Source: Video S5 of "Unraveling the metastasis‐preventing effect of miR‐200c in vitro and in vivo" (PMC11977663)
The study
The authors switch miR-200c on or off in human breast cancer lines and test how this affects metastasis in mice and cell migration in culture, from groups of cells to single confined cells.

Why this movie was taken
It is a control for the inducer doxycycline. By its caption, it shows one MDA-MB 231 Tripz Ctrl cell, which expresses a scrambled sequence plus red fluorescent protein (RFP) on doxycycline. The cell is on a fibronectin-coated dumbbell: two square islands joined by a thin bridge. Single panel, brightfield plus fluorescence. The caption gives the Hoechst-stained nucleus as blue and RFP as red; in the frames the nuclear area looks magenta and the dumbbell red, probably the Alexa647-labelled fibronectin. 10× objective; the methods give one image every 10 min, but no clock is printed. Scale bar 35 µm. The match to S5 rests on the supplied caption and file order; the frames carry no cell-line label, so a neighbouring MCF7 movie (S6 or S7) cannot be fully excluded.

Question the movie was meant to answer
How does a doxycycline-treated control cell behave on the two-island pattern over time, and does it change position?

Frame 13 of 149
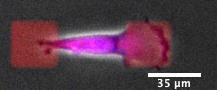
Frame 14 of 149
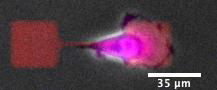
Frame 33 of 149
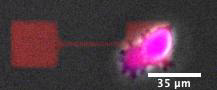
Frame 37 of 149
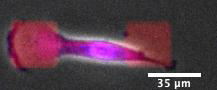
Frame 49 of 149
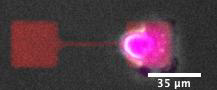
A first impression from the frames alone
The same cell appears to change its crossing style, from a flat cell with a tapering tail to a thick, blunt-rear teardrop. Seen: in the first two crossings the body on the bridge is flat, has no strong bright rim and ends in a long taper, even just after rear release (frame 14). From about frame 47 the body is bright-rimmed in most transits. After release (91, 103, 137, 148) it is a smooth blunt teardrop at the very rear, joined by a neck to a thin lamella. Frames 102, 133 and 136 are flatter again while the cell is held at both ends, so the drift is incomplete. The notes treat each compaction as local recoil and do not describe a trend over hours. Inference: cortical contractility may rise, or adhesion or spread area may fall, through cell-cycle growth, slow build-up of the doxycycline-induced construct, light stress or loss of adhesive surface. For a doxycycline control this matters, because a slow change in mechanics could exist while hopping persists.

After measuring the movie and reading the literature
A crawling cancer cell becomes more often compact
In one film of one breast cancer cell hopping between two sticky squares, the cell usually looked flat and dim-edged in the first 42 frames and usually compact and bright-edged afterwards, but both looks occurred early and late, so this is a shift in how often, not a proven new way of crossing.

A crawling cell is spread thin while its ends are held and drawn up into a thick body once its rear lets go; in brightfield the thick body has a bright rim. The first reader saw early crossings as flat and tailed, late ones as blunt teardrops, and proposed a slow change in mechanics. All that follows is one cell in one movie.

The crossing-style claim is not established. At the stage that matters, rear just released, there is one early crossing (tapered, frames 14-16) against six of eight later ones (blunt), p=0.14 by hand; release in crossing 2 fell between frames 42 and 43. Frame 12, in the first crossing, already shows a blunt bright-rimmed body, and thin tails return at 56, 63 and 113. Both shapes are available throughout.

What survives is a change in how often the cell is compact. The rim rises from about 128 to 185 grey levels, also at matched length (38-48 µm: 130 up to frame 45, 192 after) and over eleven island stays (rho 0.84, p=0.001). Bright frames are 12% of the first 42, 71% of the next 21, then over 80%; that split was chosen after seeing the data. Against it, stays 57-60 and 92-97 are nearly as dim as the early ones, stretched cells at 134-136 are as dim as early stretched cells, and spread area shows no trend, with late maxima (1501, 1515 µm²) matching the early one (1479).

Focus could not be tested properly. Ruffle edges soften, and the MCF7 KO cell's rim rises too. But the rim goes from 123 at frame 136 to about 200 at 137 as the rear lets go, and an early frame, 25, also reaches about 200, so shape drives much of it. I put a real change in the cell at about 0.6.

The cause is untested. Slow construct build-up is unlikely after 72 h of doxycycline; cell cycle has precedent (PMC6122981); light stress and chance wandering remain open.

In the passages and in Figs 7 and S4, the paper follows only the nucleus and plots no rim, area or tail. Both shapes are known in this line, though one study calls them stable within a cell (PMC8833404). What is left is a small single-cell case. Measuring rim and area against time in the authors' 89 control tracks, with a focus reference, would settle it.

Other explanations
1. Focus or optical drift as main source: about 30%. For: ruffle-edge gradient falls 19.5 to 14.8 and ruffles get less dark; S7 rim also rises. Fixed background texture too weak to test it (split-half 0.14-0.24). Against: background steady at 47-51; rim flips between neighbouring frames early and late; debris edge-to-depth ratio similar, 0.34-0.40 (frames 9-45, one outlier 0.62 at 47) and 0.38-0.41 (56-100), 0.41-0.51 (135-140), but black clips.
Given a real change (untested causes; they overlap):
2. Chance wandering between states: about 35%. Surrogates (p=0.003) argue against a stationary process, but it is one step in one cell.
3. Cell-cycle growth or G2 adhesion loss: about 25%. PMC6122981 shows adhesion area falling in G2. Against: no division seen, maximal spread area kept; growth unreadable because RFP and Hoechst saturate.
4. Light or Hoechst stress: about 15%. Against: hops and spreads widely to the end.
5. Slow doxycycline build-up: about 5%; dosed cells get 72 h before seeding.
6. Loss of adhesive surface or settling after plating: not testable here; at least 4 h adhesion is given.
Sampling: release between frames explains part of the rear-style contrast (42-43).

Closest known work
Nearest opened: PMC8833404 (passages). Same: MDA-MB-231 on fibronectin with tailed mesenchymal and small round shapes. Differs: unpatterned, 12 h recordings, shapes called stable within a cell though some change transiently and reversibly. Left as new: only that one confined cell changed how often it was compact while still hopping. PMC6122981 (opened, passages): adhesion area falls in G2; HeLa and U2OS, no hopping. PMC12392504 (opened, passages): model of two-state hopping set by cell size and softness; no drift within a cell in the passages read. PMC7985374 (opened, passages): elongation-contraction cycles in microchannels. Abstracts only: PMC3086868 (keratocytes small and round at low adhesion), PMC13192779 (fibroblast force states with different shapes), PMC10449835 (keratocyte mode switching).

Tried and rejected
Background texture as focus gauge: too weak. Debris sharpness: similar early and late, one outlier, black clips. Falling spread area: rejected. Growth or RFP build-up from colour sums: saturated and mixed; RFP and blue sums fall slightly overall (rho -0.24, -0.25), so no support for build-up. Rim width: no stay-level trend. Rear-taper length: noisy, mask loses thin tails (frame 56), used only for frames 37-42. Repeated frames: none, minimum difference 5.9.

